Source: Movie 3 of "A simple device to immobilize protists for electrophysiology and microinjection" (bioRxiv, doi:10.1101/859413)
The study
The authors build a device meant to hold swimming ciliates still for electrode recording and microinjection. A transparent polycarbonate filter (pore diameter 12 µm, smaller than the cell) is stretched over an outlet, and bath fluid is drawn down through it by a peristaltic pump or a depressurised tank (about −150 mbar).

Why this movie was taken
It tests combining suction with bath perfusion. A Paramecium tetraurelia cell is drawn against the filter by the depressurised tank while a gravity perfusion system (5 mL/min, bath about 2 mL) replaces the clear extracellular solution with one stained with copper chlorophyllin, a coloured dye; excess fluid is drained from the top. Single panel, greyscale transmitted light, viewed from above; no fluorescent marker. The objective used, frame interval, playback speed and moment of the solution switch are not stated, and no clock or scale bar is visible in the frames supplied. No structures are labelled. Many file frames are duplicates.

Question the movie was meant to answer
What happens to the cell and to the image brightness while the bath is exchanged under suction?

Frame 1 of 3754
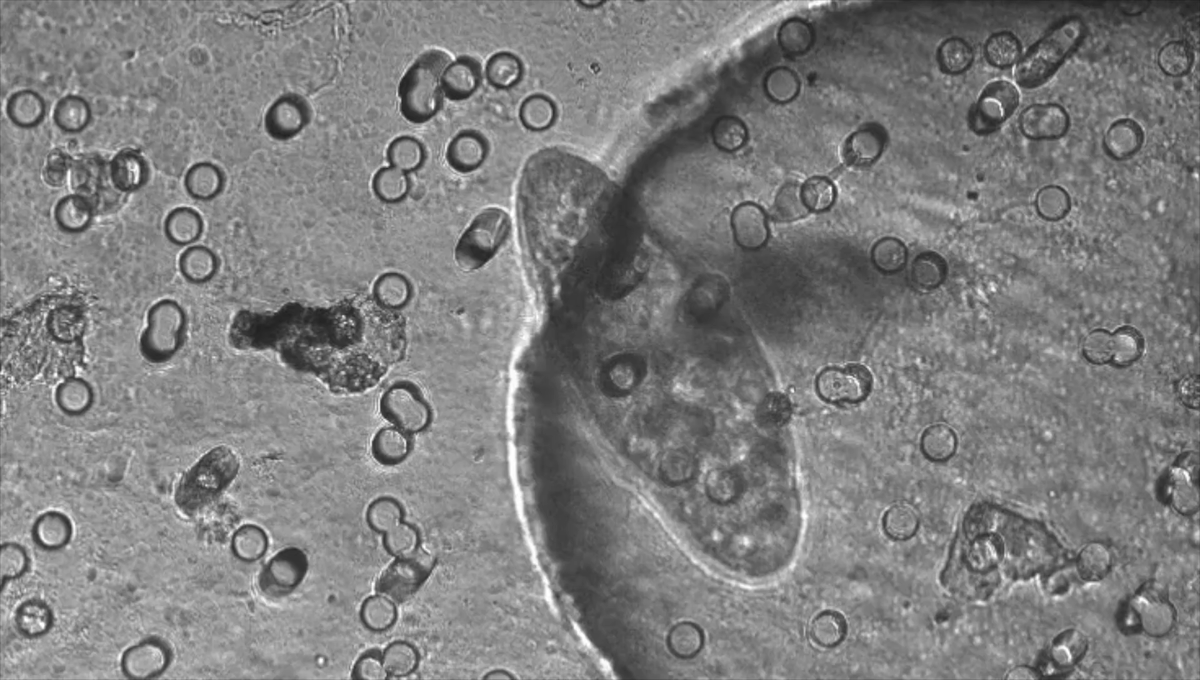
A single Paramecium tetraurelia lies pinned against the filter, its long body lying across the rim of the suction outlet, with one end over the surrounding support and most of the cell over the opening. Normally thousands of dynein-driven cilia keep such a cell swimming. Depolarisation opens calcium channels in the ciliary membrane, and the calcium that enters reverses the beat; from other work, touch at the front depolarises the cell and touch at the rear hyperpolarises it. Two contractile vacuoles meanwhile expel the water that enters by osmosis.

Here fluid drawn through the pores probably presses the cell down harder than its cilia can push it away. The pores are narrower than the body, so the cell cannot readily pass through. Its outline is smooth and continuous, which suggests an intact cortex, and its cytoplasm is full of granules and vesicles. Several rings within the body match the pores outside it and are probably pores seen through the cell, so I would not call them contractile vacuoles. Cilia are not resolved, front and rear are uncertain, and one frame cannot show whether they beat.

The experiment asks whether this hold survives bath exchange. Chlorophyllin absorbs light, so its arrival should darken the surrounding fluid; the bath now looks pale, probably still undyed, and this is the baseline.

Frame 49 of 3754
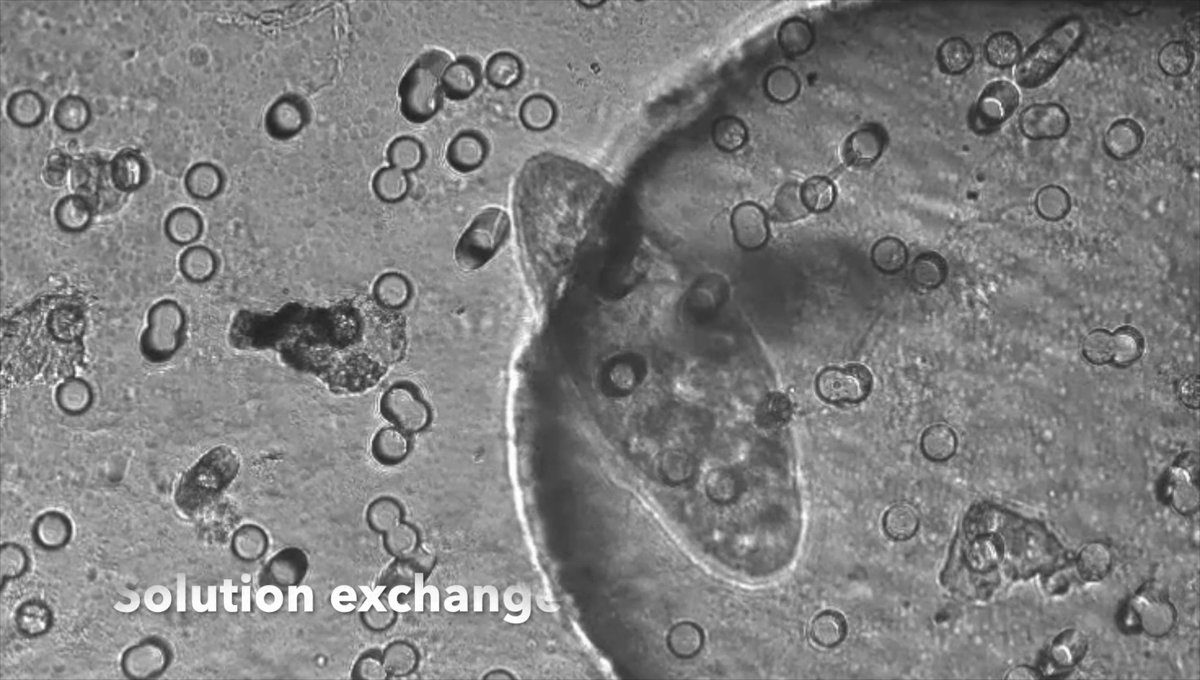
The suction still holds the Paramecium, but it does not clamp the whole body equally. The part over the outlet keeps its outline and position against the pores. The end over the surrounding support changes shape: its tip flattens and draws back toward the rim by about a fifth of a pore width, while its outer flank leans out only very slightly. The pores around it stay put, so the cell itself has moved. The drawdown is probably weaker beyond the rim, leaving that end free to yield to ciliary beating or local flow; these frames cannot separate the two. The granular texture inside this end also changes, which could reflect cytoplasmic streaming or a slight tilt of the body. The cortex remains smooth, with no sign of rupture or of the cell being drawn through a pore.

A caption now announces the solution exchange, yet the bath around the cell keeps its brightness. Chlorophyllin therefore has probably not arrived in appreciable amounts, and the small movement cannot be read as a response to the dye.

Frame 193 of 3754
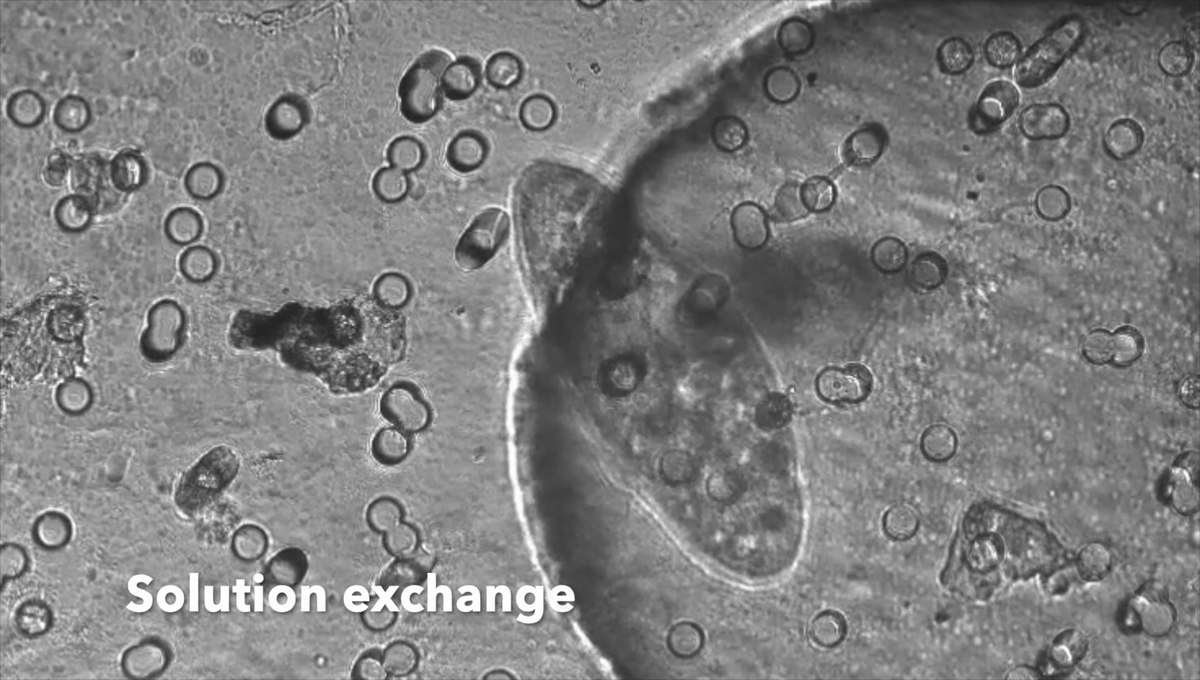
The Paramecium stays held while its interior shifts only slightly. Its outline over the outlet barely moves against the pores, and the bright granules and darker rounded bodies inside change brightness and jostle, but keep nearly the same places; their net movement is typically under a tenth of a pore width. Cyclosis, the circulation that carries food vacuoles around a Paramecium, should displace neighbouring bodies together in one direction. That is not seen here, so it is either slow at this stage or hard to see in this focal plane. Slight rolling or a focus change could produce some of the jostling.

The end beyond the rim continues to draw back gradually at its tip, while its outer flank hardly moves. Weak local suction, ciliary force or a small change in cell shape could each explain this.

The bath has not darkened, so the caption does not yet mean dye at the cell. At 5 mL/min into about 2 mL, a well-mixed bath would have a turnover time of roughly 24 seconds after dye enters, and tubing could add delay.

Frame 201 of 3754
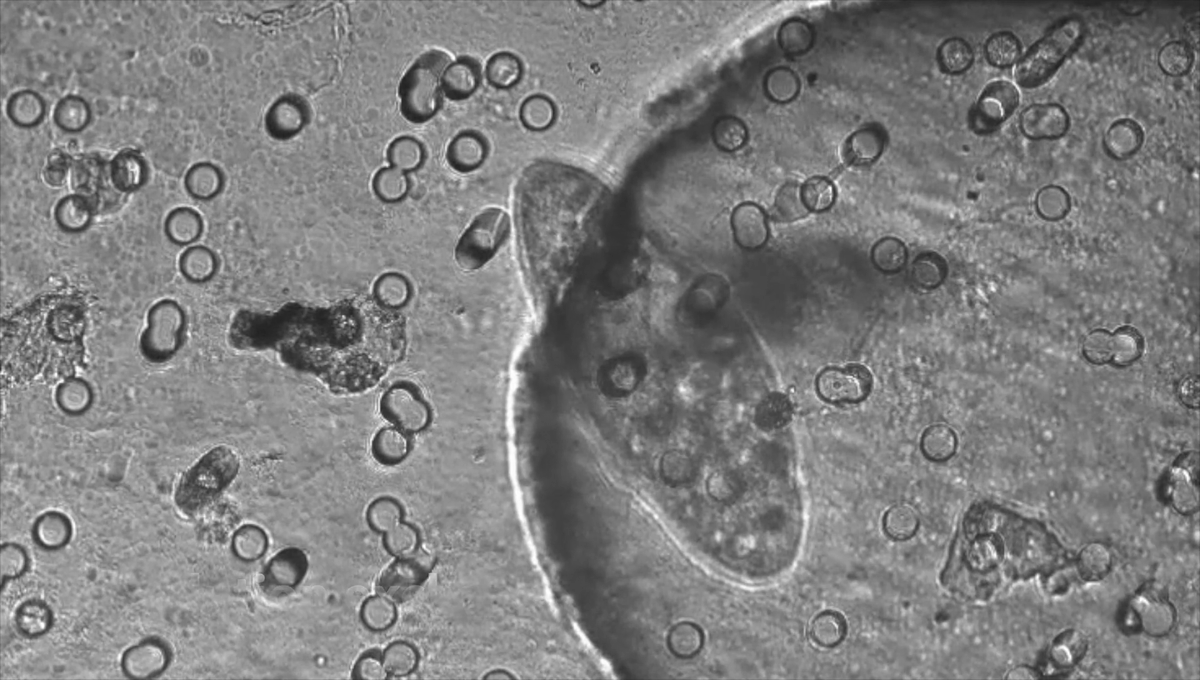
The Paramecium stays held without visible change: both the part over the outlet and the end beyond the rim keep their outline against the pores, and the cortex stays smooth. Over this short stretch of the file, which may contain duplicate images, the granules and rounded bodies inside hardly shift. That neither supports nor weakens cyclosis, which is usually slow enough to need a longer interval to show. Suction and cell are balanced for now, though the cilia, still unresolved, could be beating against the hold.

The fluid around the cell keeps its brightness, so there is still no sign of chlorophyllin reaching it. The caption's disappearance is an edit to the movie and does not mean that the exchange is complete. This remains a baseline for the held cell, before any detectable dye.

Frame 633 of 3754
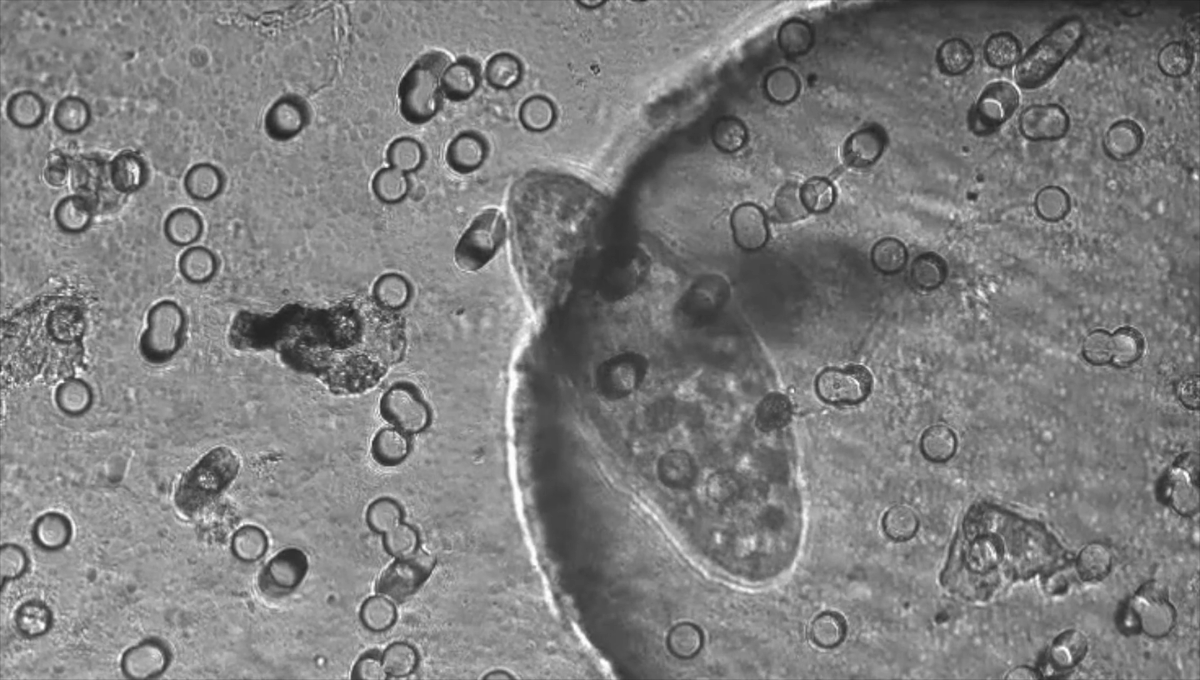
The Paramecium's contents shift a little, but do not circulate, while suction holds its cortex. Over the outlet, the bright granules near the far tip keep their places through the whole interval, and granules and dark rounded bodies elsewhere move by only about a tenth of a pore width on balance. The rounded bodies are probably food vacuoles. Cyclosis would be expected to carry such bodies along, so this longer interval weakens the case for vigorous streaming. Pressing the cell may slow it: in Paramecium bursaria, pressure from a coverslip arrests streaming (PMC2131778). Whether suction does the same here is a guess, with no unpressed cell to compare. Between these bodies and the rim, a smoother zone stays largely free of granules. It might mark the macronucleus, but nothing here identifies it.

The end beyond the rim extends slightly early on, then its tip flattens and draws back stepwise, by about a third of a pore width overall, as its flank widens a little. The part over the outlet holds, so this looks like local yielding to ciliary force, flow or cytoplasm pushed into that end.

The bath has not darkened at all, so these changes still cannot be attributed to chlorophyllin.

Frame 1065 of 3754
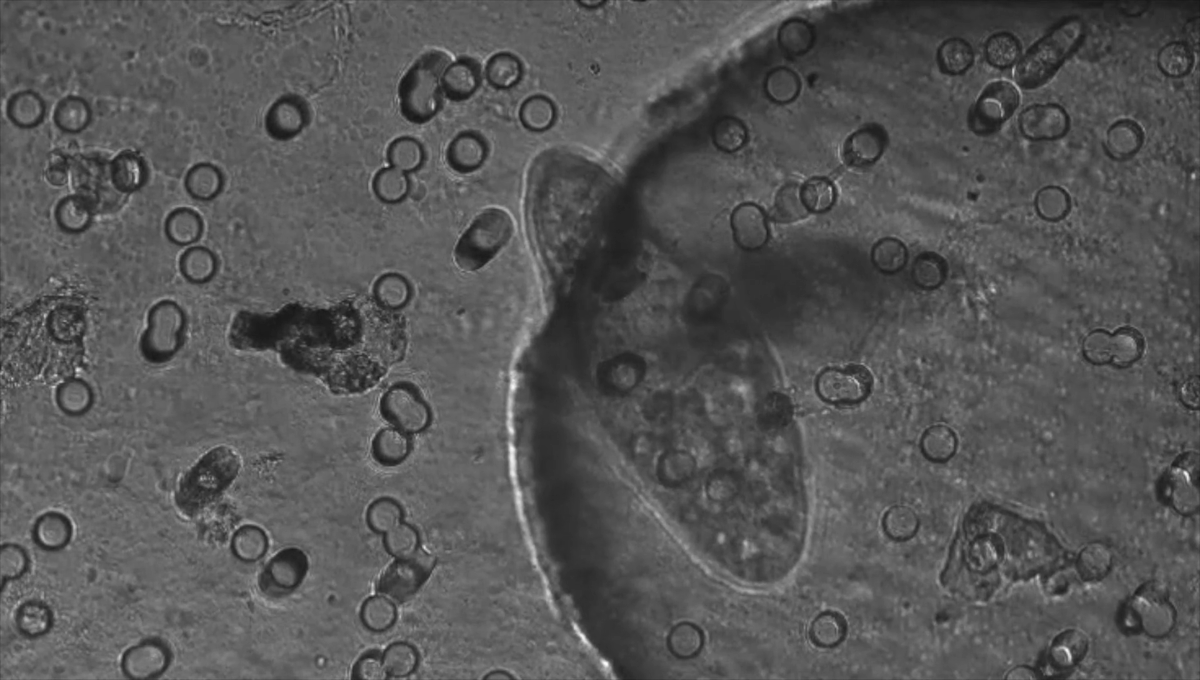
Chlorophyllin is now probably reaching the Paramecium while suction still holds it. The bath is steady until about frame 860, then darkens smoothly by about a third, over support and outlet together, as expected of an absorbing dye mixing into the bath rather than arriving as a sharp front. The cell darkens too, but the light also crosses dyed fluid above or below it, so this does not show uptake.

Shortly after the darkening starts, from about frame 900, the free end beyond the rim makes its largest excursion so far: it narrows, extends by roughly two-thirds of a pore width and swings away from the neighbouring pore. At the start of this, both edges of the part over the outlet shift slightly together toward the open filter, so the whole body probably slid or rolled a little. Ciliary force, altered flow or a response to the new solution could each cause this. The timing is suggestive, but this end made smaller movements before any dye, so timing alone does not implicate chlorophyllin.

Inside, granules and rounded bodies shift by a small fraction of a pore width in the same direction as the cortex, as a slide or roll would produce, and do not circulate. The smooth cortex and the unidentified smoother zone near the rim remain.

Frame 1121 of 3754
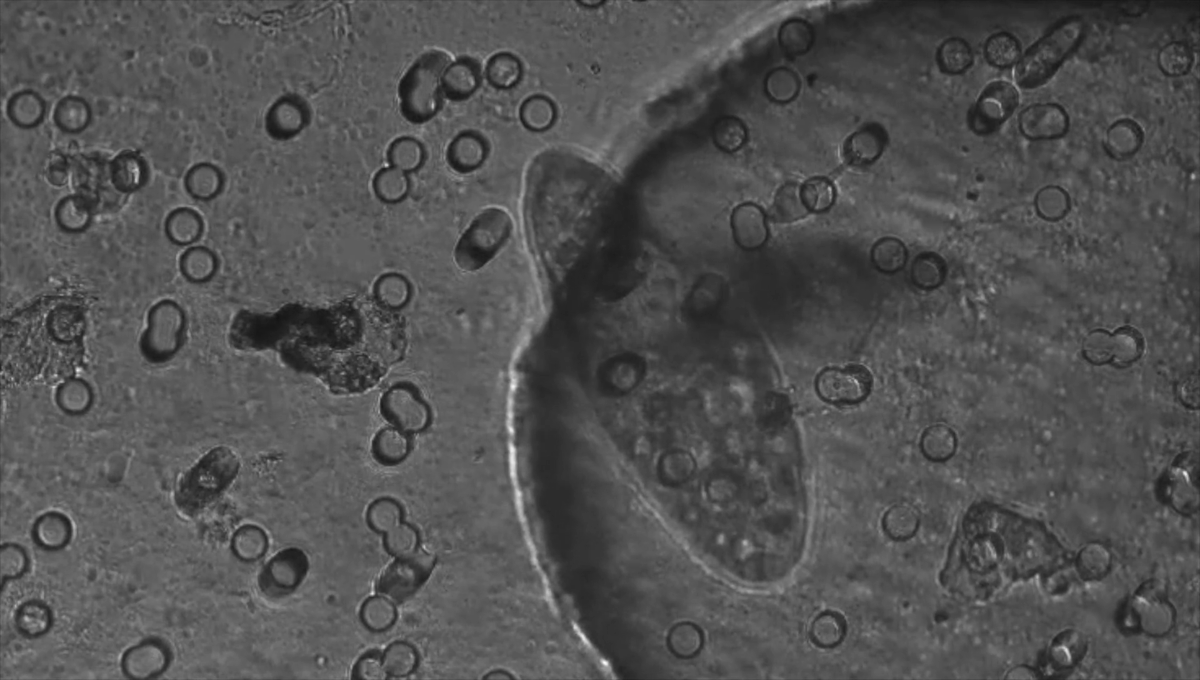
The Paramecium keeps its place under suction while chlorophyllin probably continues to build up around it. The bath over both the support and the outlet darkens slightly and smoothly, consistent with incoming dye still mixing with the older fluid, so the exchange looks incomplete. The cell shows no abrupt movement or loss of outline as this happens.

The end beyond the rim, which had just extended and swung away from the neighbouring pore, now nearly keeps its position. Inside it, granules thin out near the tip and lie more toward the rim, leaving a smoother margin under the cortex. Cytoplasm may be moving back toward the main body, although a slight roll or focus change could also shift which granules are visible.

Over the outlet, the rounded bodies and vesicles change only subtly, and the smooth cortex still shows no rupture. This argues against rapid gross damage from the dyed solution, but it does not test membrane permeability or ciliary activity.

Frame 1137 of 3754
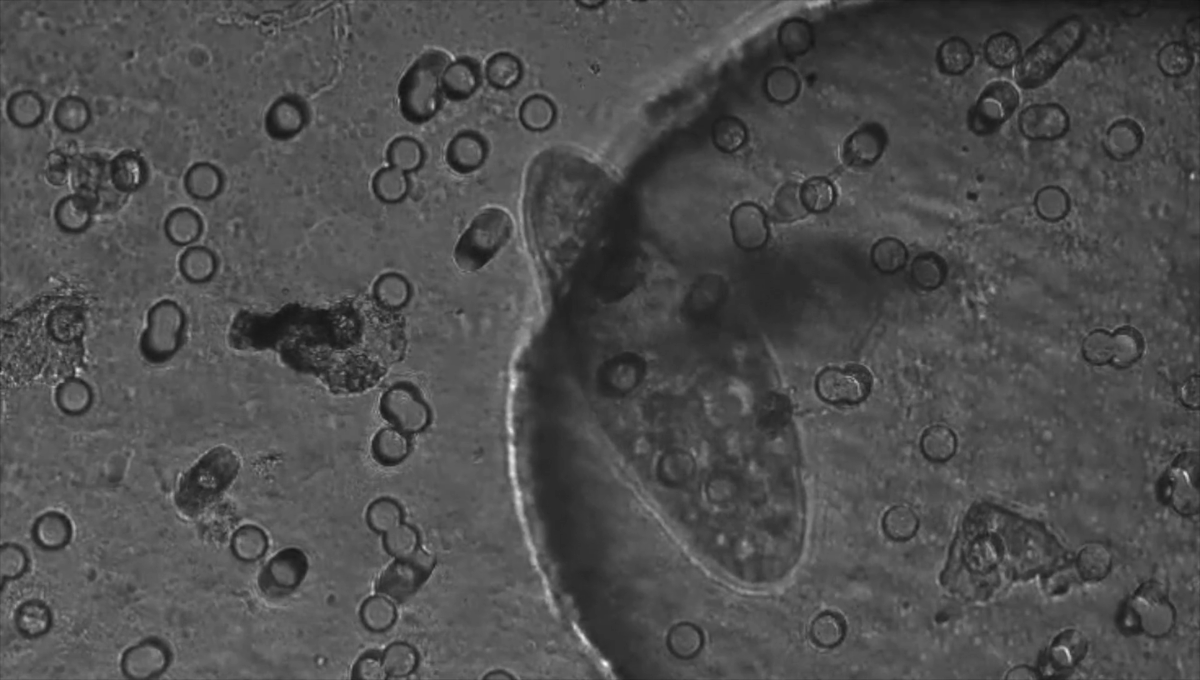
The Paramecium stays pinned without visible displacement: its outline over the outlet and the end beyond the rim both keep their places against the pores, and the cortex stays smooth. Inside the part over the outlet, some pale vesicles look slightly different beside the steadier pores seen through the cell, but the change is too small to show cyclosis and a slight focus change could account for it. The end beyond the rim keeps its extended posture, so its earlier swing has paused for now rather than grown into an escape.

The surrounding fluid dims briefly by about a tenth around frame 1128, over the whole field, and then mostly recovers, leaving it a few per cent darker than before. A denser parcel of dyed fluid passing through the light path would explain this, so chlorophyllin is probably arriving unevenly; a brief change in illumination is not excluded. The cell shows no abrupt reaction, but unresolved cilia could still be changing their beat.

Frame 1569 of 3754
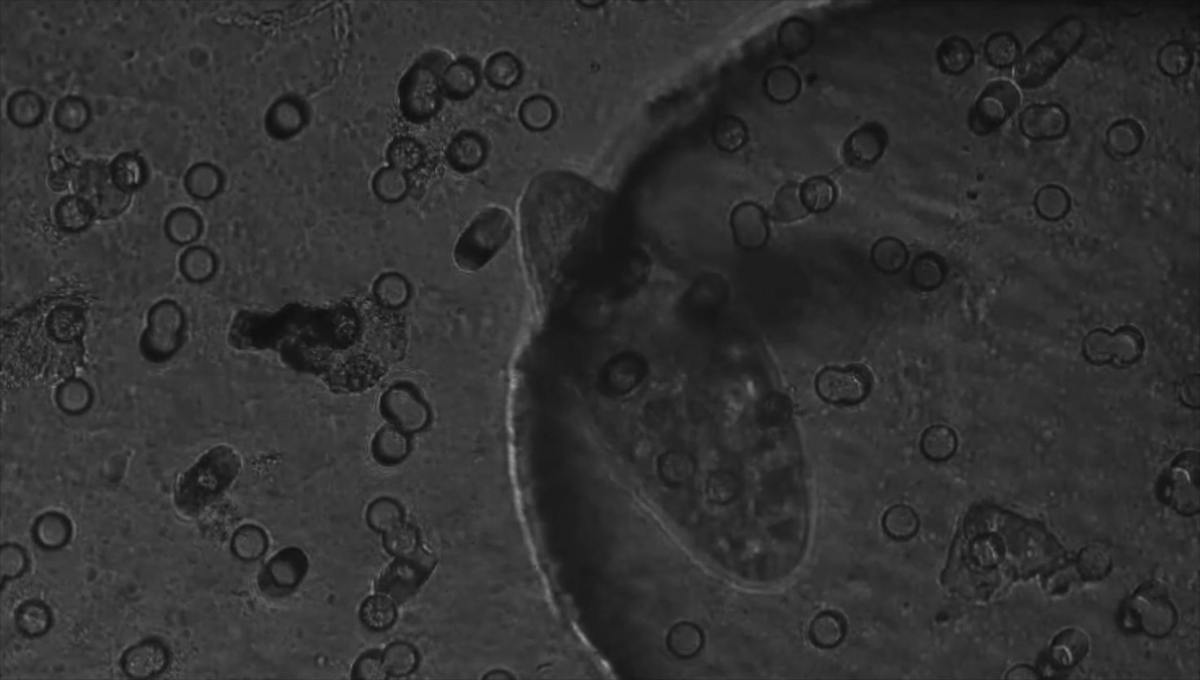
The Paramecium keeps its hold and smooth cortex as chlorophyllin probably goes on accumulating. The darkening is uneven: it falls in steps, with short rebounds before about frame 1330, and then declines more slowly to under half the undyed brightness. Parcels of dyed and clearer fluid are therefore probably still mixing. The cell darkens with the fluid, which again need not mean uptake.

From about frame 1150, the end beyond the rim shortens by about half a pore width, becomes blunter and broader, and leans back against the neighbouring pore. It then nearly keeps that posture while the dye deepens. Its earlier extension was therefore reversible. The withdrawal coincides with one of the steps in darkening, but later steps bring no matching movement, so a response to the dye is not shown. Ciliary force, local suction or a small redistribution of cytoplasm could also have drawn it back.

Over the outlet, bright granules near the far tip keep their places, and vesicles and dark rounded bodies, probably food vacuoles, regroup only locally, without circulating. A blurred shadow passes briefly near the rim late on, perhaps another cell or denser dye overhead, without any clear response from the held cell.

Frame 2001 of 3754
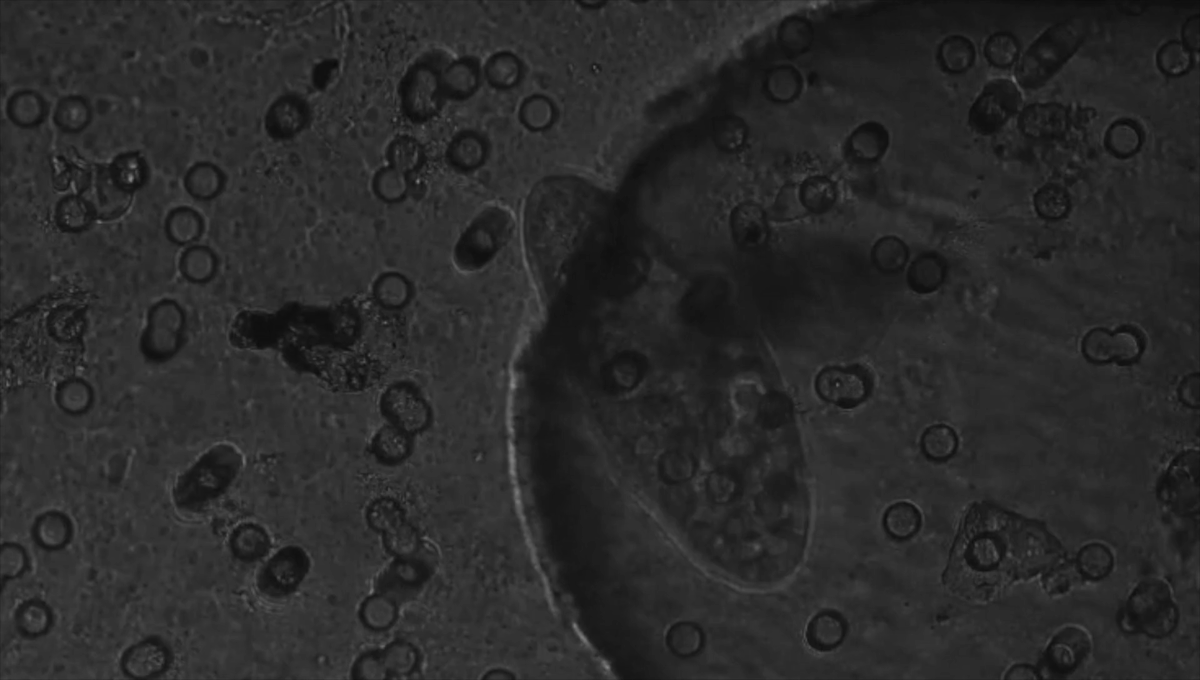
The Paramecium's free end makes a sudden, reversible movement while suction holds the rest. Near frame 1645, the end beyond the rim extends by about a quarter of a pore width and swings away from the neighbouring pore within some 14 frames, then relaxes by about frame 1750. The body over the outlet hardly moves. Speed and recovery would suit a burst of ciliary force or a flow disturbance, but cilia are not resolved. Over the remaining frames this end draws in only slightly.

Near the cortex facing the outlet, a bright, irregular patch gradually becomes a pale compartment with a clearer curved border, beside the same pore throughout. A vacuole turning or coming into focus would explain this. A filling contractile vacuole is possible, but I see no fill-and-collapse cycle. Other vesicles regroup locally, without circulating.

Fine particles collect rather abruptly on several pores from about frame 1725, after the sudden movement had begun to relax, and then largely stay there. Fluid is therefore probably still being drawn through the filter. The cell does not slip as they arrive.

The bath darkens a little further, so chlorophyllin is probably still accumulating, without visible gross damage to the cell.

